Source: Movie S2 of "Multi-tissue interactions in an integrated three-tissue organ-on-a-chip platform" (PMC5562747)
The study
The authors build liver, heart and lung tissue models from human cells, house them in perfused microreactors, and test how they respond to drugs alone and when connected. The cardiac organoids are spheroids of about 1,000 cells, made from human iPS cell-derived cardiomyocytes with 10% primary human cardiac fibroblasts, held in a fibrin-gelatin gel.

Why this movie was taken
It is part of the description of the method for following cardiac organoid activity, in the baseline condition (no drug). A camera built onto the microreactor films the organoid; custom MatLab code then finds the moving pixels in each frame. This is the processed black-and-white output, not the raw image: white marks pixels scored as moving, black marks pixels that are not, so brightness does not report tissue or a fluorescent marker. Single panel, 640 by 480 pixels, 310 frames. No clock or scale bar is visible in the frames supplied; frame interval, magnification and threshold are not given in the text.

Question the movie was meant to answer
Is movement detected in the cardiac organoid at baseline, where in the field, and how does the amount of it vary over time?

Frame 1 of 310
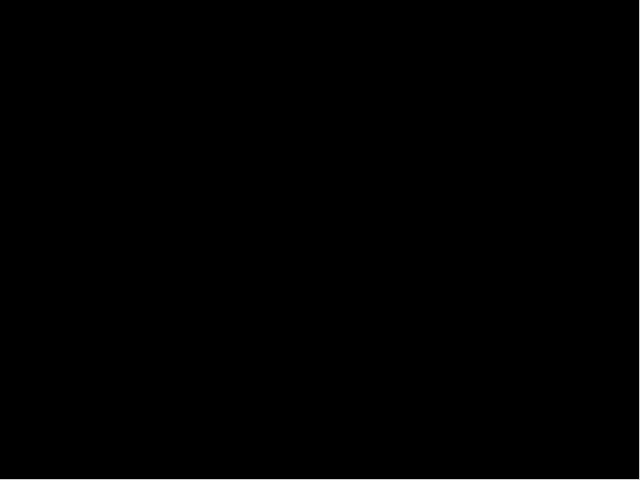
The cardiac organoid is a spheroid of about 1,000 human cells, iPS-derived cardiomyocytes with 10% cardiac fibroblasts, anchored in a fibrin-gelatin gel. In cardiomyocytes generally, spontaneous depolarisation opens L-type calcium channels, calcium released from the sarcoplasmic reticulum adds to that influx, and calcium binding to troponin lets myosin pull on actin. The cells relax as SERCA and the sodium-calcium exchanger clear the calcium. iPS-derived cardiomyocytes are usually immature enough to pace themselves, and gap junctions carry each action potential between neighbours so that a spheroid can shorten as one. Fibroblasts supply matrix and mechanical coupling, and the gel yields and recoils with each pull.

The recording asks whether this machinery produces detectable movement without drug, where, and in what rhythm. It reports mechanical displacement only, so voltage and calcium must be inferred. In a closely related published method, each frame is compared with a resting reference frame, so the marked area grows as tissue shortens and shrinks as it relaxes (PMC5618030). If that applies here, the marks show tissue out of its reference place rather than tissue in motion.

At this moment no part of the organoid is scored: the field is empty, including the close-up region. The tissue may be resting between beats, but a first frame that serves as its own reference would also be empty, so this silence cannot establish quiescence, and the organoid's position and outline remain unknown.

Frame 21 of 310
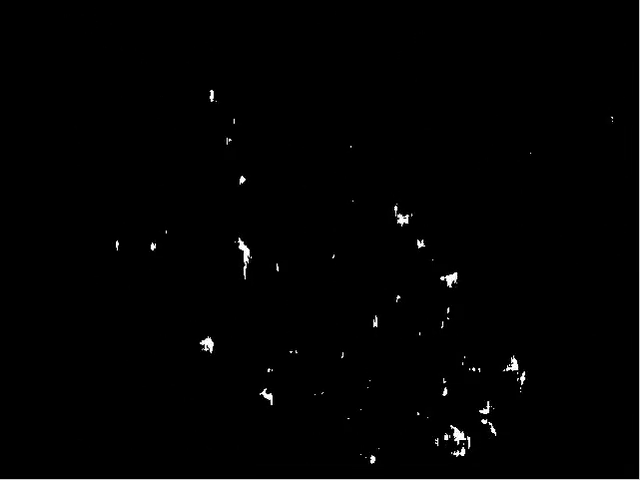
The organoid is probably already moving, with displacement concentrated at a few places where its tissue pulls on the gel or on neighbouring cells. From about frame 11, patches keep reappearing at nearly the same sites: a dense cluster, a diagonal row leading toward it, and a narrow streak on the opposite side. Together they suggest parts of a spheroid's edge, where a small shift changes the image most. A still interior could therefore be contracting tissue with little contrast, rather than non-beating cells.

The earlier burst, scattered and blocky and strongest away from these sites, fades by frame 11. That looks more like the motion detector settling and compression noise than a contraction wave, and supports reading the empty first frame as start-up.

No sampled frame after the first is free of motion, and no contraction–relaxation cycle can be separated yet. Asynchronous shortening, slow recoil or residual noise remain possible, so the falling signal does not show weakening contraction.

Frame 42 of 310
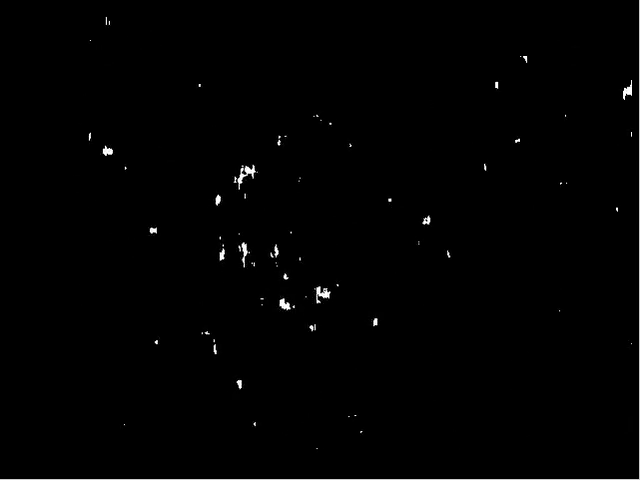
The cardiac organoid probably beats here: after weak motion through frame 25, displacement appears by frame 28 along both flanks and the lower end together, as expected if coupled cardiomyocytes shorten and pull the tissue boundary inward. This supports the edge reading and makes the low-motion frames before it look like rest between beats.

The displacement then changes place. The right flank dominates first, the left strengthens by frame 31, and by frames 35–39 only a left-hand arc and a smaller inner curve are still marked. By frame 42 mostly scattered specks remain, some well outside the organoid and probably noise.

In a related study, such a sequence was read as a beat starting at one end of the organoid and propagating to the other (PMC5618030). Normal conduction in cardiomyocyte sheets would cross a spheroid this small in milliseconds, so a travelling action potential is a doubtful cause of a multi-frame shift unless the tissue couples poorly. Uneven relaxation and gel recoil are likelier guesses: if the marks report distance from a resting position, the right flank has already returned near it while the left is still pulled away. One episode cannot establish rhythm.

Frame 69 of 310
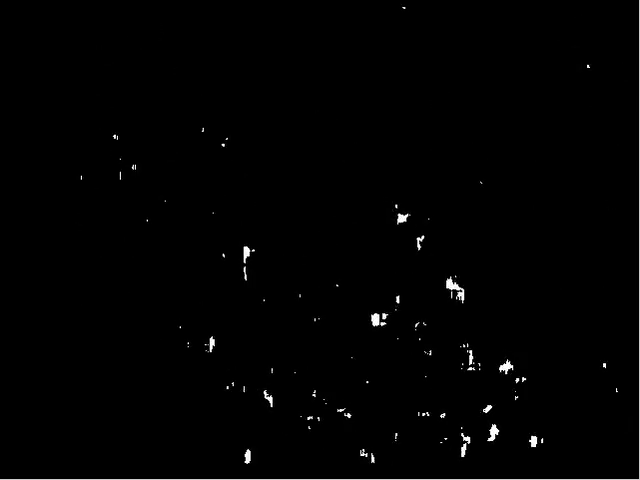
The cardiac organoid is probably in a resting phase, with no sampled frame showing a displacement like the earlier beat-like episode. That episode spanned about 13 frames, so a similar one should not have slipped between these samples, although a briefer twitch could have. The inner curve has gone quiet by frame 47, leaving specks around the presumed boundary. In cardiomyocytes generally, this would be diastole: calcium is cleared, cross-bridges detach, and pacemaker currents can depolarise the membrane without causing movement.

The rest is not fully still. The lower end gains displacement gradually through the interval, clearly from frame 55, and by frames 65–69 so does the flank that led the earlier episode. Several patches stay in place across those last frames, favouring local tugging, slow settling of tissue in the gel or flicker at high-contrast edges over a synchronous beat. The rise could also be early shortening, but no coordinated surge has followed yet, so no beat interval can be measured.

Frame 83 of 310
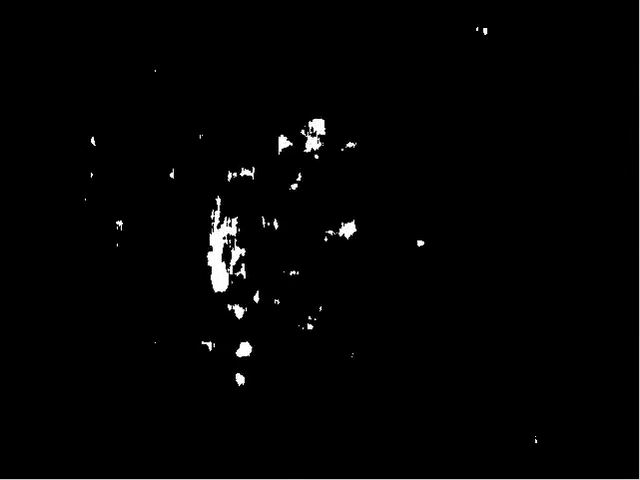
The organoid probably beats a second time, with the same regional order as before, making spontaneous, repeating contraction more convincing than random noise. The flank that led the first episode is still only patchily active at frame 71, spreads with the lower end by 74, and joins the opposite flank in an almost complete outline by 76. By 78 the leading side is weakening. By 81–83 it and the lower end are nearly still, while the left flank and a few upper sites keep moving.

Self-paced cardiomyocytes shortening together would explain the near-simultaneous outline. The repeated late left-sided phase suggests a fixed asymmetry, perhaps uneven gel attachment, slower relaxation or a poorly coupled region; displacement cannot separate these. The earlier low-level rise may have included the start of this shortening.

The two surges begin roughly 45–50 frames apart, a first interval estimate, but without a frame rate it gives no beats per minute, and two events cannot show regularity.

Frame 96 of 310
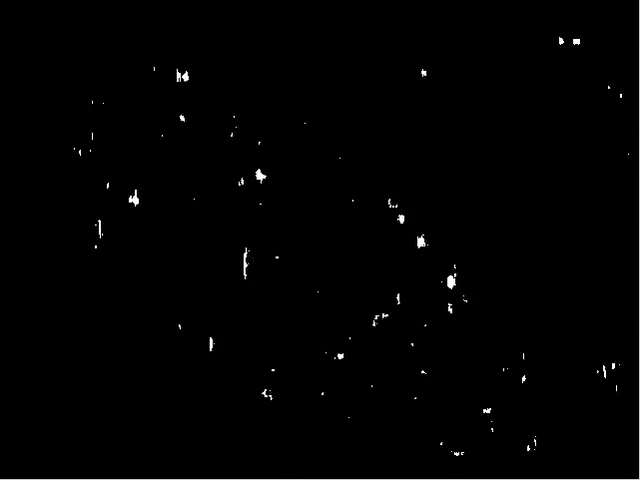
The organoid finishes its second beat-like episode and returns to rest, probably as its cardiomyocytes clear calcium, cross-bridges detach and the gel stops recoiling. The left flank keeps moving through frame 87, and the inner curve seen late in the first episode reappears by frame 85. By 89 both have nearly stopped. This repeat of the late phase strengthens the case for a fixed mechanical asymmetry, though it could still be slow relaxation or late shortening. The stop looks abrupt, but a threshold would cut off a gradual slowing in the same way.

The late motion ends roughly 45–50 frames after its first ending, matching the interval between onsets, so the two episodes last about equally long.

From frame 92 mostly specks remain, some far outside the tissue. The right flank is silent at 88–89, then regains sparse displacement by 92–96. Its low-level signal therefore restarts early in rest rather than only just before a beat, which makes slow settling of the tissue as plausible as early shortening; flicker at edges near the threshold remains possible.

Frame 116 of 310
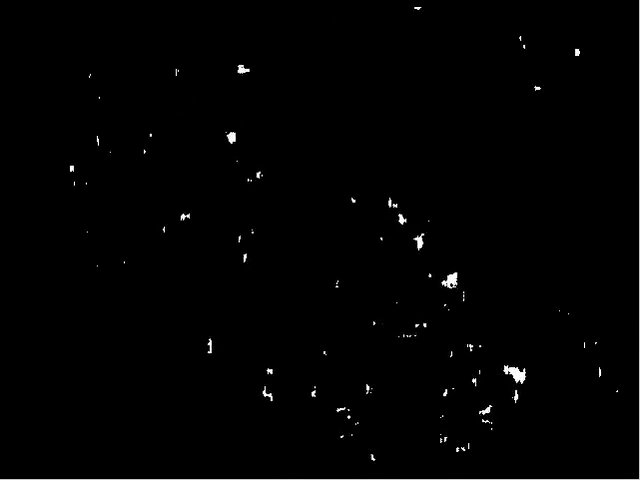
The organoid stays in its resting phase, with no coordinated displacement like the two beats. Its boundary is quietest at frame 99. From frame 103 patches return along the right flank, and the lower end becomes more active by 109-116, though the flank dips again at 113, so the rise is uneven.

A similar build-up filled the same part of the previous interval, roughly 27-41 frames after beat onset, at the same two regions. Specks beyond the tissue show no such trend. The repetition suggests that this displacement is tied to the beat cycle rather than being pure edge flicker. Simple gel recoil fits poorly, since it should be strongest just after a beat and then decay. Slow or locally uncoordinated shortening before the main contraction is possible, but threshold flicker could still explain part of it.

If pacing is regular, the cardiomyocytes should contract together again around frames 119-124, which would test both the rhythm and this precursor idea.

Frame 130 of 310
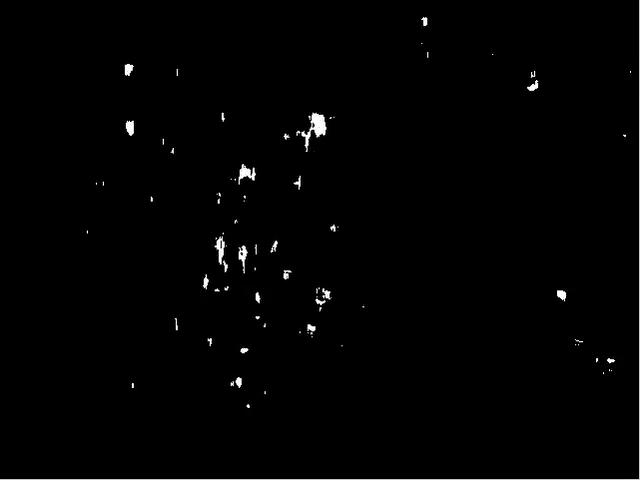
The organoid contracts a third time, making a self-paced, regular rhythm the best reading. The boundary surges between frames 116 and 118, slightly before my predicted window, so both onset intervals are about 45 frames. Such regularity fits cardiomyocytes following one dominant pacemaker region, with gap junctions probably recruiting the rest.

The regional order also repeats. The right flank dominates at 118 while the left and lower end already move; by 123 the left flank leads, and through 125-128 only its arc and the inner curve persist, fading by 130. Three matching sequences argue for a stable mechanical asymmetry, such as uneven attachment or a slower-relaxing region, though late local shortening remains possible.

The low-level build-up again preceded the surge at the same sites, supporting a link to the cycle. Because the right flank must return before each new pull, this motion may instead be its slow re-lengthening, a possibility I dismissed too readily as recoil; direction is not recorded.

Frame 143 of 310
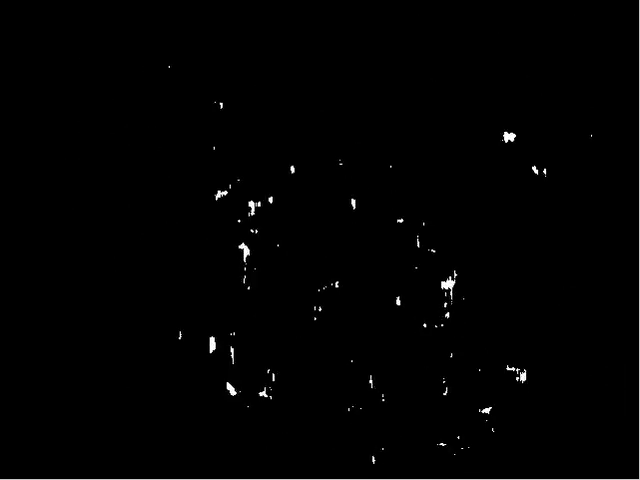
The organoid has finished its third beat and rests: the last left-sided motion drops away between frames 130 and 132, about 13 frames after onset. In cardiomyocytes generally, this would be the interval when calcium has been cleared and the membrane drifts back toward threshold.

Small sites along both flanks and the lower end stay active at this low level. A thin row on the left flank scores in nearly the same place from 137 to 141, and one interior site switches on and off without joining a wider movement. These look more like high-contrast edges hovering near threshold than local twitching.

The right flank and lower end behave differently: almost silent at 130–131, they regain displacement unevenly but progressively toward 143, about 25 frames after onset, as in the two earlier rests. The left flank joins them only in frame 143, and one frame is too little to say that it shares the build-up. Slow settling of the tissue after each beat fits this side-specific return better than general flicker. A steady pacemaker should trigger the next beat near frame 162.

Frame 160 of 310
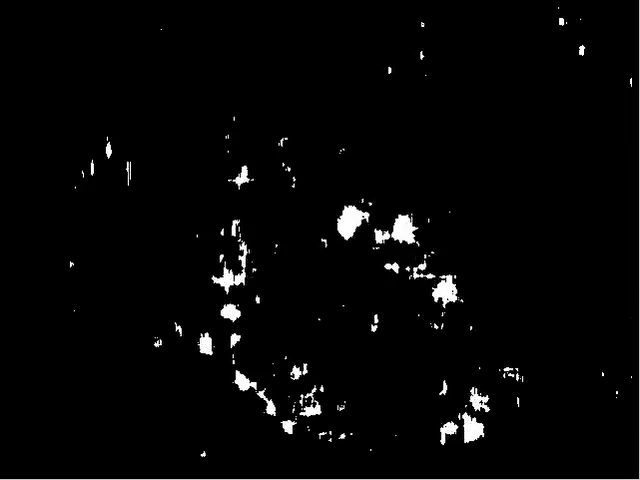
The organoid begins a fourth contraction, and its right flank clearly moves before the rest. At frame 157 this flank surges while the left is almost still. By 160 the left flank and lower-left boundary have joined, so most of the outline moves together. The cardiomyocytes probably receive the action potential almost at once, with thicker or less firmly anchored tissue on the right crossing the motion threshold first. Slow conduction through poorly coupled tissue is possible but cannot be tested without the frame interval.

The surge starts at 157, ahead of the predicted 162 and about 39 frames after the third onset, so I overstated the pacing as a steady 45 frames. Self-pacing may be speeding up slightly, or simply varying from beat to beat, as is common in iPS-derived cardiomyocytes.

From 146 to 154 the right flank and lower end gain displacement unevenly, so the late-rest build-up recurs for a third time. It stays local until the surge, which fits slow settling at least as well as a precursor twitch. The persistent interior patch fades by 155–156, just before the beat starts, so it probably is not a trigger site.

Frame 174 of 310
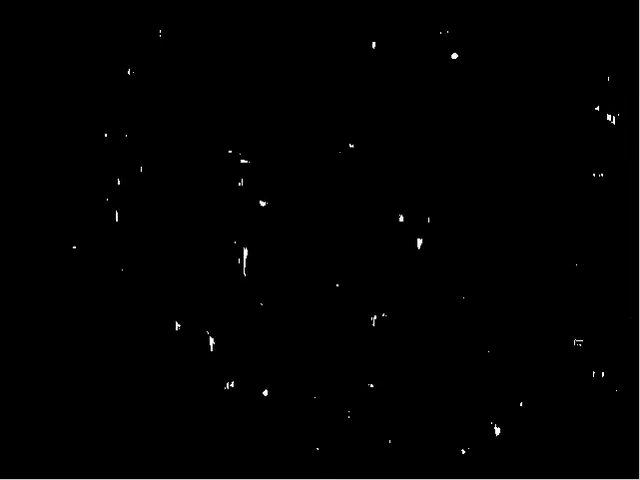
The organoid completes its fourth beat and relaxes, with the displacement again handed from right to left. The right flank and lower right end quiet sharply by frame 162, while the left flank stays strong through 165–167. The inner curve is clearest at 168–169, just before coordinated motion stops by 172. Its appearance so late in each beat fits tissue recoiling as cross-bridges detach, though a slower-contracting region could look the same.

Movement again lasts about 13 frames, so the shorter onset interval probably came from a shorter rest rather than a briefer contraction. That would fit earlier pacemaker firing with little change in contraction–relaxation time.

The left flank's peak displaced area has shrunk at each beat and is now just over a quarter below that of the first, while the right flank's is nearly unchanged. The left side may be shortening less or gripping the gel differently, although slow drift against the threshold could also cause this.

At 172–174 a thin left-flank streak and a small interior site score where they did at rest, suggesting that the tissue springs back to a similar shape.

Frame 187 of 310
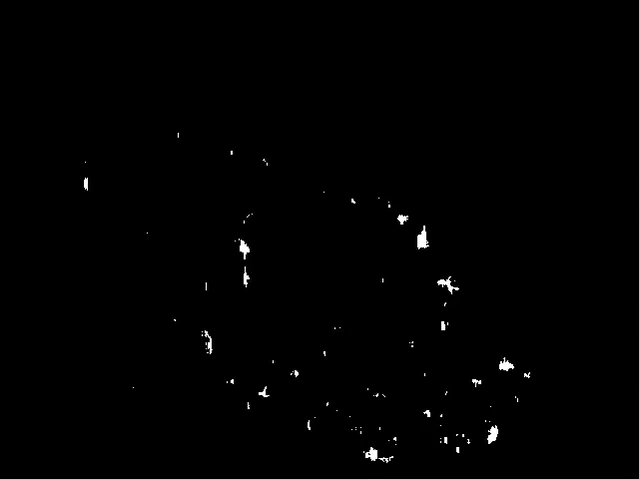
The organoid stays in its resting phase, but small displacements gradually gather along its right flank and lower end. From frame 178 to 185 several right-flank sites become more active, and by 187 both regions score more strongly, about 30 frames after beat onset. The left flank changes less and no coordinated surge appears.

Specks far outside the tissue alternate between strong and weak in successive frames and follow no trend, so a general rise in noise does not explain the build-up. It has now recurred after each of the four beats, at the same two regions, and is therefore probably linked to the cycle. Slow re-lengthening or settling under gel tension, or early uncoordinated shortening, could produce it; some edge flicker remains possible.

An interior site near the right flank grows through 185, then is essentially gone at 187 as the flank strengthens. It may be a textured spot creeping as the tissue settles, and no wave spreads from it to suggest a pacemaker. Earlier intervals of roughly 39-47 frames put the next beat near frames 196-204.

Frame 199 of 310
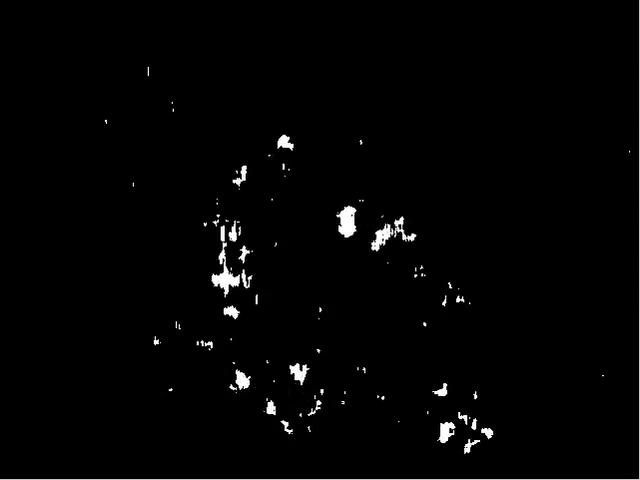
The organoid fires a fifth beat inside the expected window, so its pacemaking continues without drug. Motion stays sparse through frame 195, then much of the outline surges by 197, right flank, lower-left boundary and left flank together. Cardiomyocytes recruited almost at once through gap junctions would probably produce so abrupt a start. By 199 the right flank has largely quieted while the left strengthens, the same handover as before. A compact patch on the upper edge moves strongly in both frames, probably a textured piece of tissue being pulled.

Onset follows the fourth by about 40 frames. The last two intervals are similar and shorter than the first two, consistent with slightly faster pacing, though ordinary variability could explain it.

The build-up of late rest continues up to the beat: the right flank weakens somewhat by 195, but the lower end keeps gaining and both strengthen at 196, one frame before the surge. That is compatible with early shortening, or with slow settling that is simply overtaken by the beat. The interior site returns by 189 and grows at 195, but the surge does not visibly spread from it.

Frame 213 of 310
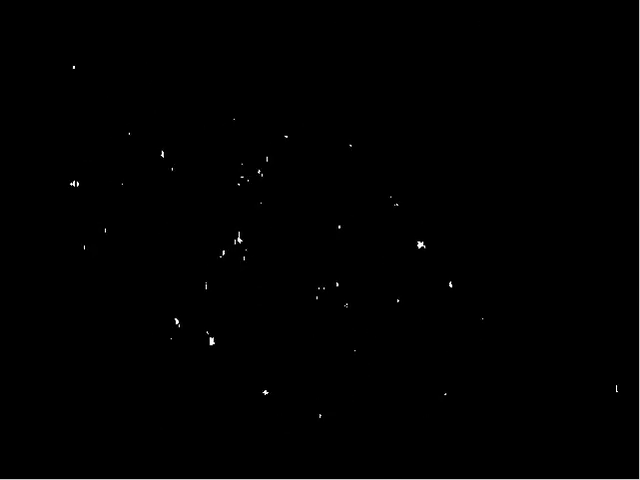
The organoid completes its fifth beat and relaxes, again handing displacement from right to left. The right flank and lower-right end are nearly quiet by frame 201, while the left flank stays strong through 206. The inner curve is clearest at 206, about 10 frames after onset, then fades. A site near the top moves from 204 to 208 as the upper-edge patch dies away, suggesting that deformation passes to neighbouring tissue. Two left-sided patches outlast the rest at 211, and only specks remain by 213.

Movement lasts about 12 frames, so excitation–contraction timing looks stable across beats at this resolution. The left flank shows no pause between shortening and relaxation. That is expected if the marks report distance from a resting position, which is greatest at the turning point, rather than speed, which would fall there. Its graded fade fits gradual cross-bridge detachment and gel recoil better than the abrupt stop I described for beat two.

The left flank's peak displaced area has fallen again, to about 70% of its first-beat value; weaker local shortening, changed attachment and drift against the threshold could all explain this. Recent pacing puts the next contraction near frames 231–240.

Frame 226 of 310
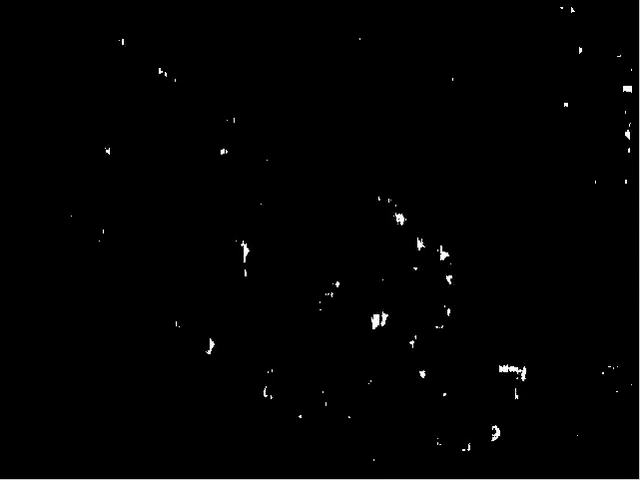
The organoid rests between its fifth and sixth beats, with slow local displacement but no coordinated contraction. From frame 215, only about 18 frames after beat onset, two upper right-flank sites are active, and they stay so through 224. Displacement then spreads down this flank and into the lower-right end by 224–226, while the left flank keeps only its small, fixed streaks. Slow re-lengthening or settling under gel tension would fit a signal that starts so soon after relaxation and gathers gradually; calcium-driven early shortening would not be expected to last this long.

The interior site emerges clearly by 222 and widens at 226, at about the same phase as in the last cycle. That recurrence makes local settling of textured tissue more plausible, and again no wave spreads from it.

Specks far beyond the organoid only alternate between successive frames and show no matching rise, so general noise does not explain the build-up. If settling runs through the whole rest, the flank should stay displaced until the next beat resets it.

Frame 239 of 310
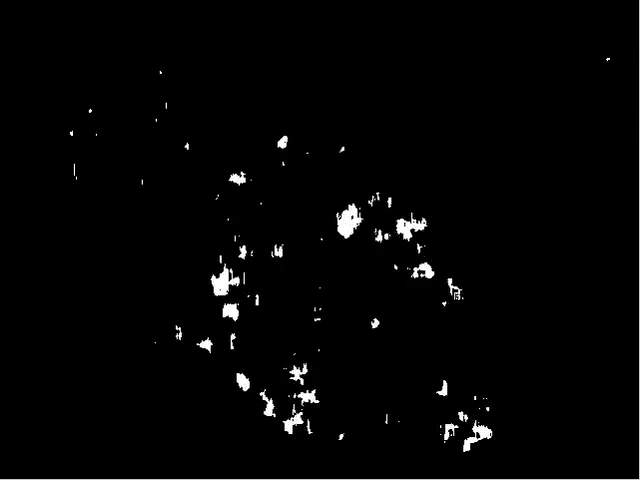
The organoid contracts a sixth time inside the predicted window, its outline surging between frames 235 and 237, about 40 frames after the fifth onset. The last three intervals average about 40 frames against about 45 for the first two, so faster pacing now looks more likely than beat-to-beat scatter. Pacemaker cells probably reach threshold sooner after each rest, perhaps because of slight warming, though the cause is invisible here and uneven frame timing could mimic it.

The right flank again leads with both lower corners, while the left keeps only its resting streak until it joins strongly at 239. The upper-edge patch from beat five moves again, showing that the tissue deforms reproducibly.

The right flank dips a little at 233-235 but never falls silent, and the lower end keeps its displacement, so the late-rest build-up lasts until the beat. Slow settling that the beat overtakes, or early shortening on the leading side, both fit. The interior site fades by 233, returns at 235, strengthens with the surge and shrinks at 239. It is probably pulled passively rather than initiating the beat.

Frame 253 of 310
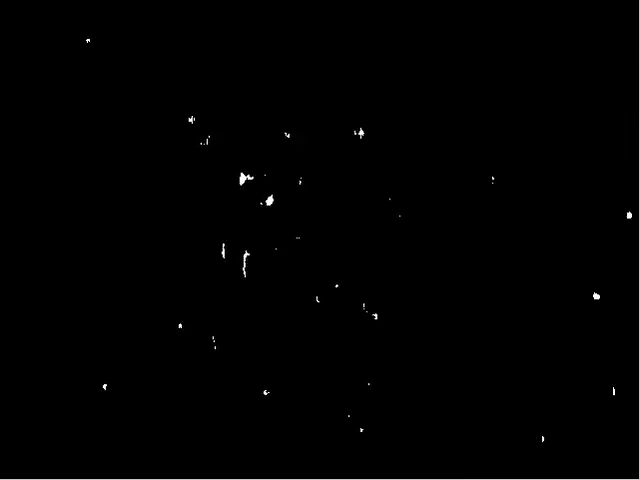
The organoid completes its sixth beat and relaxes. The right flank and lower-right end are nearly quiet by frame 241 and most of the lower-left boundary by 244, while the left flank stays strong through 248. The inner curve builds from 246 and is still visible at 251. Only scattered specks, two small upper-left sites and the thin left-flank streak remain at 253. Movement again lasts about 14 frames, so faster pacing still seems to shorten the rest rather than the contraction.

The upper-edge patch shifts inward through 244, as in every earlier beat, while a lower-left patch creeps outward through 246. Some tissue may still be pulled in as other parts re-lengthen, but a thresholded patch can also change position as different edges cross the threshold.

The left flank's peak displaced area is now about 60% of its first-beat value, against about 80% on the right. The side that moves last is therefore losing more scored displacement, through weaker shortening, changed attachment or drift. Recent pacing puts the next contraction near frames 273–280.

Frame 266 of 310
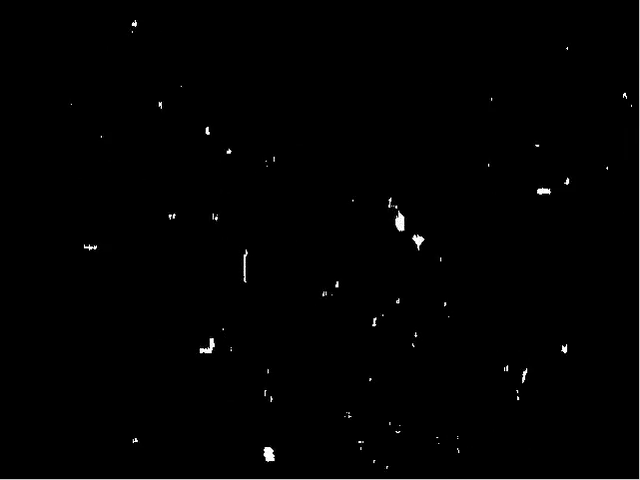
The organoid is in diastole after its sixth beat. The last upper-left motion dwindles through frame 257, the quietest sampled point, about 20 frames after onset, and no coordinated contraction follows.

Two upper right-flank sites then resume by 259 and stay in place through 266, dipping at 264. The fifth beat was followed by a similar return at nearly the same phase, so this is probably linked to the cycle, with slow re-lengthening or settling under gel tension a leading guess. Specks outside the organoid alternate between successive frames without trend, so general noise is a poor explanation, though edge flicker remains possible. A lower-left boundary site also strengthens, so settling may not be confined to the right.

A central interior site fades from 255 to 257. It is not the site near the right flank that grew late in the previous rests, which is still almost silent here, so it says nothing about that site's timing. The left-flank streak barely changes, as expected for an edge hovering near threshold.

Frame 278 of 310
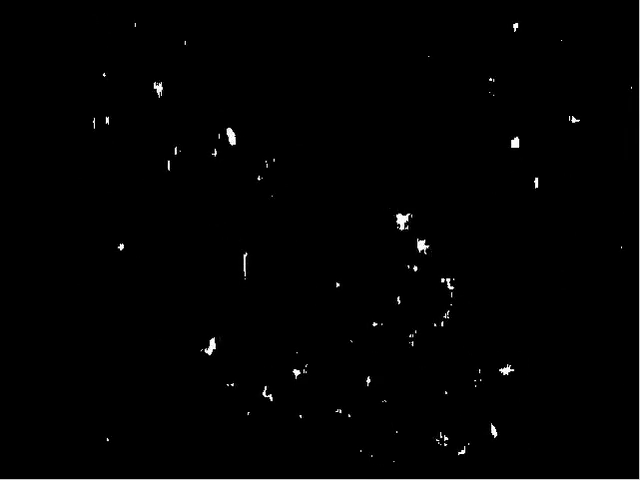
The organoid is still waiting for its seventh beat: by frame 278, 41 frames after the sixth onset, no coordinated contraction has begun. The window I gave is almost over, and this interval already exceeds the last three, so my case for steadily faster pacing weakens. Beat-to-beat variation in when the pacemaker cells reach threshold, common in iPS-derived cardiomyocytes, is now at least as good a reading.

Low-level displacement nevertheless spreads along the right flank. Its two upper sites persist throughout, others join below them from 274, and by 276–278 a broken row continues toward the lower end, itself patchily active but weaker than in earlier rests. Specks beyond the organoid jump about without a matching rise, so general noise alone explains this poorly.

As before, the flank grows rather than quiets toward the end of rest. Slow settling would do this, and so would early shortening on the side that usually leads; the left flank shows little beyond its resting streak. Edge flicker could still account for part of it.

